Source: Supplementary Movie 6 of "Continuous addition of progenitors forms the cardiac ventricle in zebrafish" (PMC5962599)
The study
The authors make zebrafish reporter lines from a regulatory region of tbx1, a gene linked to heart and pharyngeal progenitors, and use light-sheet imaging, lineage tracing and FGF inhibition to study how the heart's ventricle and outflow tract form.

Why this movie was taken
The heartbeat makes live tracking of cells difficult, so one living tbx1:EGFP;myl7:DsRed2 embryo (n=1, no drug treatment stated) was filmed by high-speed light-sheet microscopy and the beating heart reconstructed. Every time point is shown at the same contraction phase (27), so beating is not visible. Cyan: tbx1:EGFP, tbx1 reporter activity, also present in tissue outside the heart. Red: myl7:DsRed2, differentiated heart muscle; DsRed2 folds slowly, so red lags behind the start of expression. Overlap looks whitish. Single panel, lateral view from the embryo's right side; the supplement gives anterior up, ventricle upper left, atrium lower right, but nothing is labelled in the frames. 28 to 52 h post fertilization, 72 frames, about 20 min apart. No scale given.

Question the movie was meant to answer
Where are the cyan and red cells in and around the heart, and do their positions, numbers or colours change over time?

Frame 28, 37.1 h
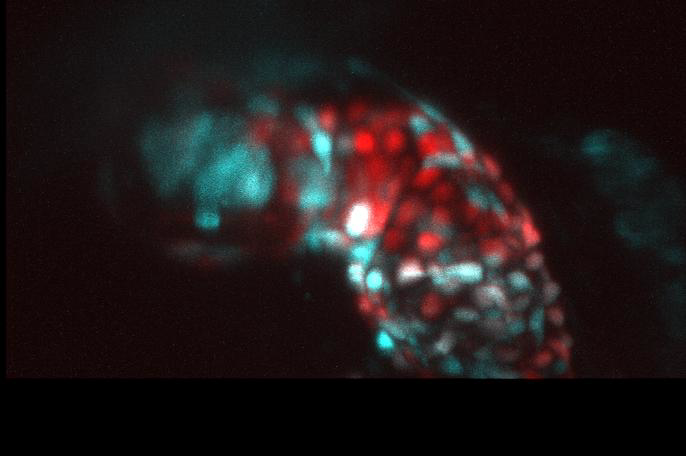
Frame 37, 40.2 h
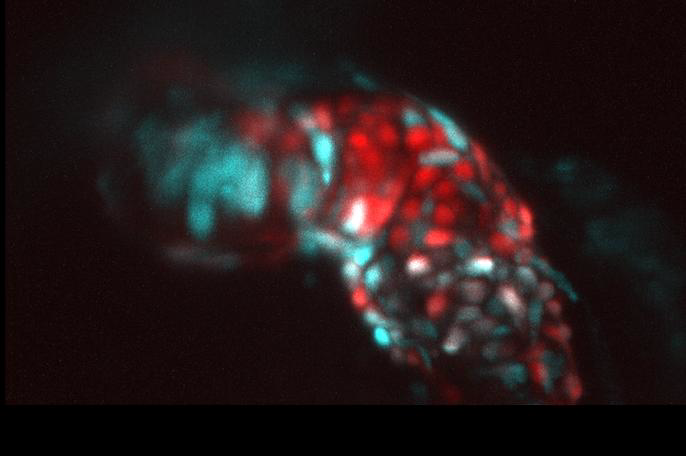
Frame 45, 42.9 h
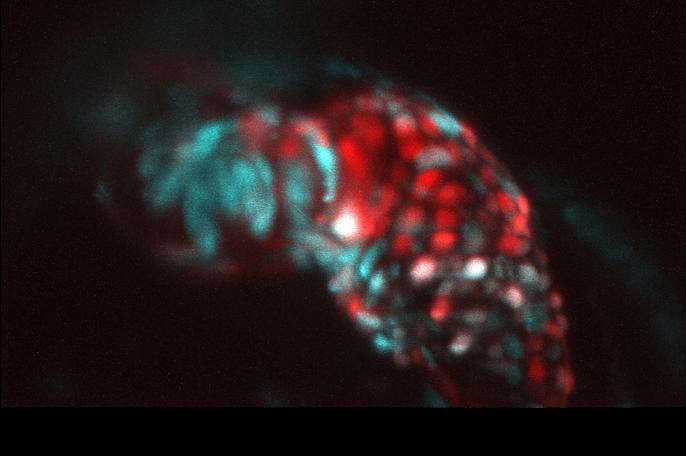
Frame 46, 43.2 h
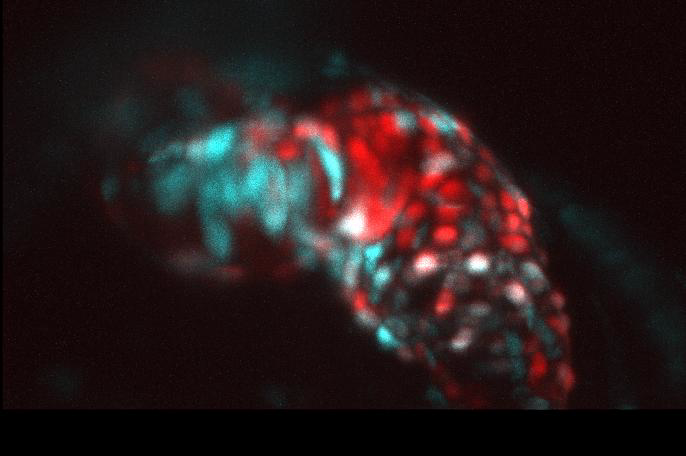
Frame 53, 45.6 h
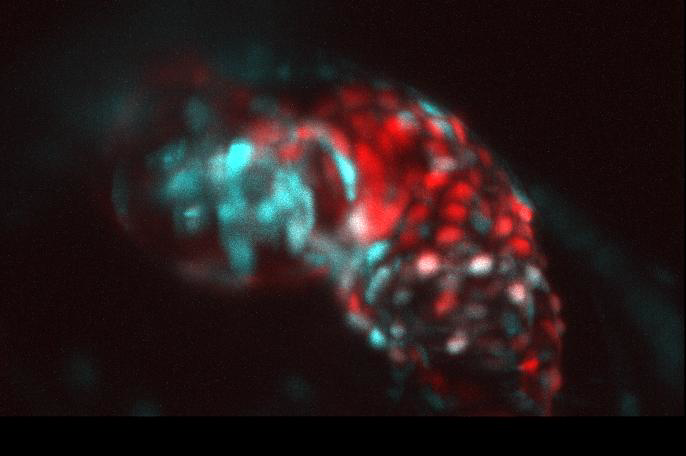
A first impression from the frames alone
The EGFP-rich tissue sits inset from the DsRed2 wall, like an inner lining. Seen: once the DsRed2 outline becomes visible (about 36–37 h), the EGFP mass does not fill it. A dim gap separates them along much of the far and lower sides, and it persists to 52 h. Established knowledge: at this age endocardium is separated from myocardium by cardiac jelly. Inference: some of the mass may be tbx1-reporter-positive endocardium rather than ventricular muscle or progenitors, which would change how EGFP-only cells in the heart are read. Alternatives are EGFP-rich near-side myocardium projected over the lumen, or outflow tissue overlapping the ventricle.

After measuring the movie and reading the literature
Green heart tissue appears inset from muscle wall
In one live zebrafish heart, green tbx1-reporter tissue looks partly separated from the red muscle outline, but the movie is a flattened view of the whole heart, so it cannot show whether the tissue is an inner lining or green muscle cells lying face-on in the wall, which seems likelier.

What cannot be tested comes first: this is one embryo shown as a maximum projection, with no z-slices and no endothelial marker. Cell identity in the green mass cannot be settled from it.

The first reader noticed that the cyan tissue does not fill the red outline, and wondered whether it is an inner lining. The pixels confirm part of this. Along a lower ray, a cyan-poor gap is present in 16 of 16 sampled frames from 37 to 52 h, 24 px wide at frame 28, 54 at 52 and 37 at 72. Over five rays it is found in 44 of 80 measurements, and in only 2 of 16 leftward. The gap also contains DsRed2, 33-80% of the wall peak on the lower ray. The outline carries EGFP patches. By eye, one finger reaches the lower wall by about frame 50-59 and a band runs to the tip.

Geometry could produce this. Fig. 4 states that the images are maximum projections. A muscle wall with patches of green cells, flattened, shows face-on patches in the middle and a thin red rim. In the one rotating heart opened, drug-treated, an EGFP-rich patch seems inset face-on and sits at the rim when turned. In other embryos, about half of ventricular muscle cells are EGFP-positive, arrested 54 h hearts are reported with all incorporated EGFP cells DsRed2-positive, and photoconverted sheath cells become ventricular muscle in 10/11. The mass is brighter than the atrium in 3 of 4 sampled frames, though dimmer at frame 19.

Some measurements do not favour muscle. The finger is about 4-9 times brighter in EGFP than its flanks at frames 50 and 72, but its red exceeds both flanks in only 4 of 12 frames, by about the expected bleed-through. EGFP and DsRed2 follow each other less in the ventricle (0.07-0.44) than in the atrium (0.62-0.71). Even red with patchy green predicts this, and so does a green-only lining.

The endocardial idea is reasonable, and not new. The text says tbx1 reporter expression and lineage tracing exclude endocardium; the review file says the reporter is weakly expressed throughout it. Jelly-separated endocardium with contacts to muscle is established.

Verdict: the inset look is real but partial and projection-dependent. Face-on mosaic muscle is likeliest (about 65%), endocardium as main component about 15%. What is left is a mismatch between paper and review file, and a caution that EGFP-only pixels in this heart need not all be muscle precursors.

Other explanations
A. EGFP-positive endocardium separated by cardiac jelly as the main component (about 15%; some contribution about 50%). For: the authors tell reviewers that tbx1:EGFP is 'weakly expressed throughout the whole endocardium'; the mass runs from the atrioventricular side to the tip with finger-like contacts; no DsRed2 excess in the finger; collapsed endocardial tubes in jelly and endocardial protrusions reaching muscle at 24-72 h are known. Against: brightness after frame 37, red in the gap, tbx1 lineage result. The finger looks cell-wide (about 25-40 px by eye).
B. Undifferentiated EGFP-only outflow tissue overlying the ventricle (about 12%). For: the authors report EGFP+/DsRed2- outflow cells; finger without red excess. Against: they say those never cross into the ventricle.
C. Artefact as the whole cause (about 8%). Against: the down-left gap is found in 16 of 16 frames and moves with the heart. For: depth blur, projection and chroma compression limit every reading here. Contraction phase could not be assigned: Movie 7 frame 50 matches frame 1 best (r=0.998), but the blurred mass gives no clear systole or diastole.

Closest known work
PMC5962599 (source; opened): same movie; reads the tissue as muscle precursors; weak endocardial reporter stated only in the review file; gap not described. This is the nearest, and leaves as new only the unnoted gap and the finger's missing red excess, neither tied to an identity.
PMC8916774 (opened, passages): zebrafish endocardial protrusions and touchdowns on muscle at 24-72 h with endothelial markers; similar geometry, no tbx1.
PMC6463132 (opened, passages): review of cardiac jelly and the collapsed endocardial tube in contracted tubular hearts (chick images); same layering, no tbx1.
PMC8599455 (not opened, search summary): mouse Tbx1 multilineage cardiopharyngeal cells; different question.
Searches 27 and 38 found no other paper on tbx1-reporter endocardium in zebrafish, but cover only titles and abstracts of open papers.

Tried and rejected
EGFP/DsRed2 correlation and the finger red profile as identity tests: both rivals predict the result, because projection keeps the brightest red along each line of sight. Rising R/G as proof of differentiation: confounded by overlying wall. Movie 7 to see the gap open and close: no red, 28 h, blurred mass. Edge tracing left and up was unstable: gap found in 2 of 16 and 8-10 of 16 frames. Finger width and first contact are by eye, without tracking.

